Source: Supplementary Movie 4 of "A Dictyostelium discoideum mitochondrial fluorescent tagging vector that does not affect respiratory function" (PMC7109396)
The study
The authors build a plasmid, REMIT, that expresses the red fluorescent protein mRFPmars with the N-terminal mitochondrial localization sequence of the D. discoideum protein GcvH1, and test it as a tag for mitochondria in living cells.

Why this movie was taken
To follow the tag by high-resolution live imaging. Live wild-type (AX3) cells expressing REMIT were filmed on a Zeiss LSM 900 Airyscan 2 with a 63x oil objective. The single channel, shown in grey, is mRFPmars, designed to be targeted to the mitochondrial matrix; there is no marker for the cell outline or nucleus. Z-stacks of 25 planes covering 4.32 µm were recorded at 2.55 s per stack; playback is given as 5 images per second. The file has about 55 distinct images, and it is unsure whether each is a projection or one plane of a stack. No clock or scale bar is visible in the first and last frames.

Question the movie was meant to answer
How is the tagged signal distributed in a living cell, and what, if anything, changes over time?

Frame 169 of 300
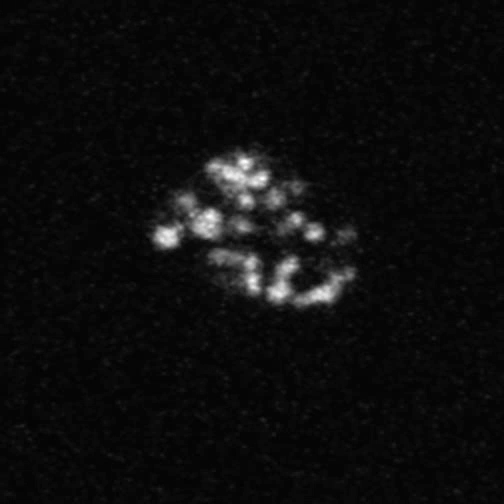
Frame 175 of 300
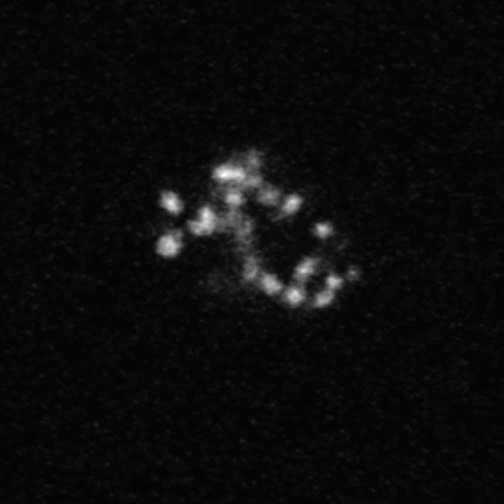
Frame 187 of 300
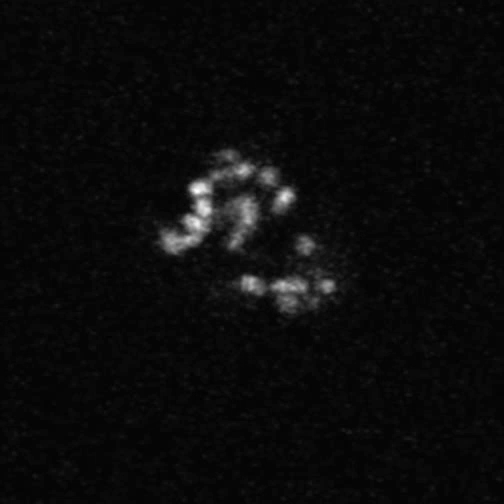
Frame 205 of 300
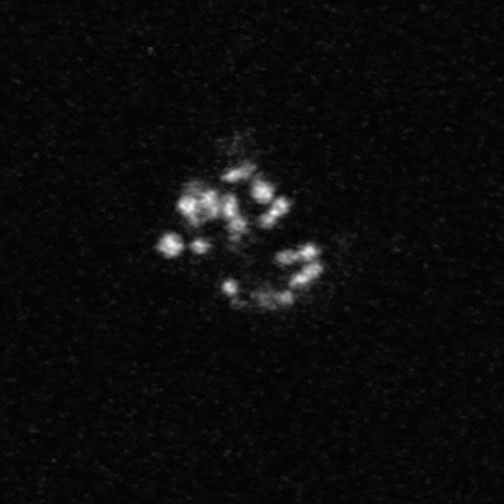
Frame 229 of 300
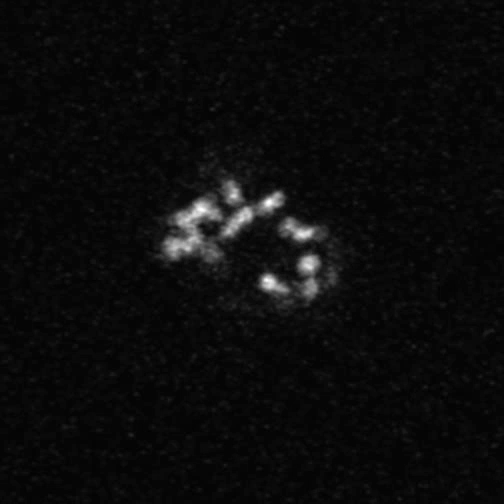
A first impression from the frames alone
One mitochondrion is held at a fixed spot while its neighbours regroup around it. Seen: a bright body occupies nearly the same place at the flank from about frame 169 onward. Neighbours form a chain (187), a zigzag (194), rods (211) and a branched cluster (229-236) around it. The notes measured it within about a quarter of its width for ten images, about 23 s (frames 181-240), longer than at any other spot. It settles there after bodies move out to that flank (151-163) and slide along it. Established: mitochondria can be tethered to cortex, ER or cytoskeleton in other cells, such as yeast cortical anchors. Inference: a site-specific anchor, or a quiet corner of the cell such as an adhesion or rear, rather than uniform flow. Identity is less sure after frame 229 because of crowding.

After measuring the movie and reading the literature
One mitochondrion sits still at cell corner
In one amoeba, one mitochondrion-sized spot stayed almost fixed at the outer corner of the mitochondrial cloud for about 18 seconds while its neighbours moved, which fits the non-moving mitochondria already counted in this organism and does not show an anchor.

The boldest claim that stands is small: one body, in one of three cells filmed over time, stayed nearly still for about 18 s while its neighbours moved. Its cause could not be tested, because the movie has no cortex, ER, actin or outline marker, no photolabel and no drug; and the closest available comparison, Movie 3, holds no equally still case.

The stillness itself is real. Movie 4 has 50 distinct images. At the left tip of the mitochondrial cloud a bright body settles at frame 175 and keeps within 2.56 px rms until 217, 8 images. Other bodies took steps of about 8 px between the same images, and neighbours within 45 px moved as far, forming the chain, rods and branched cluster the reader described. It is the tightest hold at all nine detection settings, and occupancy counted without linking picks the same spot. A random walk built from measured steps rarely gives it, though mobility is not uniform and the spot was picked by eye. At every step to 217 it was the only body within 14 px of its last place, which favours one object; a merger at 187 and changes in brightness leave some doubt. It is still moving at 169, and from 217 it creeps inward, so the reader's 23 s includes drift.

The likeliest meaning is an ordinary pause. A quiet corner is plausible, since the body is the outermost point of the signal, but evidence is mixed: in this cell edge bodies are as mobile as interior ones, and another still stretch of margin held no such body; in Movie 3 marginal bodies are only slightly stiller. A tether fits equally simple facts but rests on one event. Relative to its median, no Movie 3 chain (0 of 637, 0 of 601) is as still, and Movie 2 has too few images to judge. So neither a repeatable anchor nor a general corner effect is shown.

The source paper, read in full with Fig. 3 and mmc6.docx, presents Movie 4 only as monitoring dynamics and reports no tracks or stationary bodies. The nearest known work, Woods et al. 2016, already counts stationary mitochondria in wild-type Dictyostelium, and shows that actin disruption lowers the moving fraction; a later study finds 64% moving. What is left as new is a tracked single example with its place, duration and moving neighbours. Cortical tethers are established in fission yeast; I found none for Dictyostelium in limited searches.

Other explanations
(1) Site-specific tether to cortex, ER or cytoskeleton: 0.2. For: neighbours move at full speed, edge position alone does not slow bodies in this cell, and the hold is rarer than a homogeneous walk gives. Against: n=1, about 18 s, inward drift afterwards, no equally still case in Movie 3, no marker. (2) Replacement of one mitochondrion by another at the same corner: 0.1. For: merger at 187, brightness changes, 2.55 s sampling. Against: only one detected body within 14 px at every step to 217, others 14.6-43 px away. (3) Chance in ordinary random motion: 0.04; about 0.002-0.01 in a homogeneous walk, but mobility is not homogeneous and the spot was picked by eye. (4) Artefact (repeated frames, drift, a z-scan): 0.01; only distinct images used, the rest of the cell moves, flat intensity, and no raised correlation at lag 25 (0.23, against 0.23 and 0.22 at lags 24 and 26). Whether the images are projections or one plane is not settled.

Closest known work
Nearest: PMC4801864 (passages opened), Woods et al. 2016: AX4 Dictyostelium, single-plane kymographs, mitochondria scored moving or stationary ('straight vertical line'); 72% and 87% moving in controls; latrunculin-B lowers the moving fraction by about 75%, nocodazole by 39%. Same: stationary and moving mitochondria in wild-type cells. Left as new: one tracked body with its place (outer corner), duration and the simultaneous motion of its neighbours. PMC7016976 (passages opened): 64 +/- 5.8% of AX4 mitochondria moving; same limits. PMC6829665 (passages opened): Mcp5 tethers mitochondria to the cortex in fission yeast meiosis; a true anchor, other organism. PMC3492061 (opened): Dictyostelium fission and fusion; the matches were only in references. PMC7140473 (opened): no match. PMC5766657, PMC11893792, PMC11240580 (search results only): mitochondrial tethers in yeast, neurons and retinal epithelium.

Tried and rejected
Stage or whole-cell stillness: rejected. Movie 4 as a z-scan: rejected. Dependence on detection settings: none over 9 settings. Edge position as a general cause of slowness: not found in Movie 4, small in Movie 3. Match in Movie 3: my first reading of 'comparably still' was withdrawn after the ratio test gave 0 of 637 and 0 of 601. Cell outline from smoothed background: not found. Shuffled order: exceeded, except that at the loose radius of 8 px one shuffle of 8 reached 10 against 13 observed. First Movie 2 test used windows longer than the movie and was rerun.

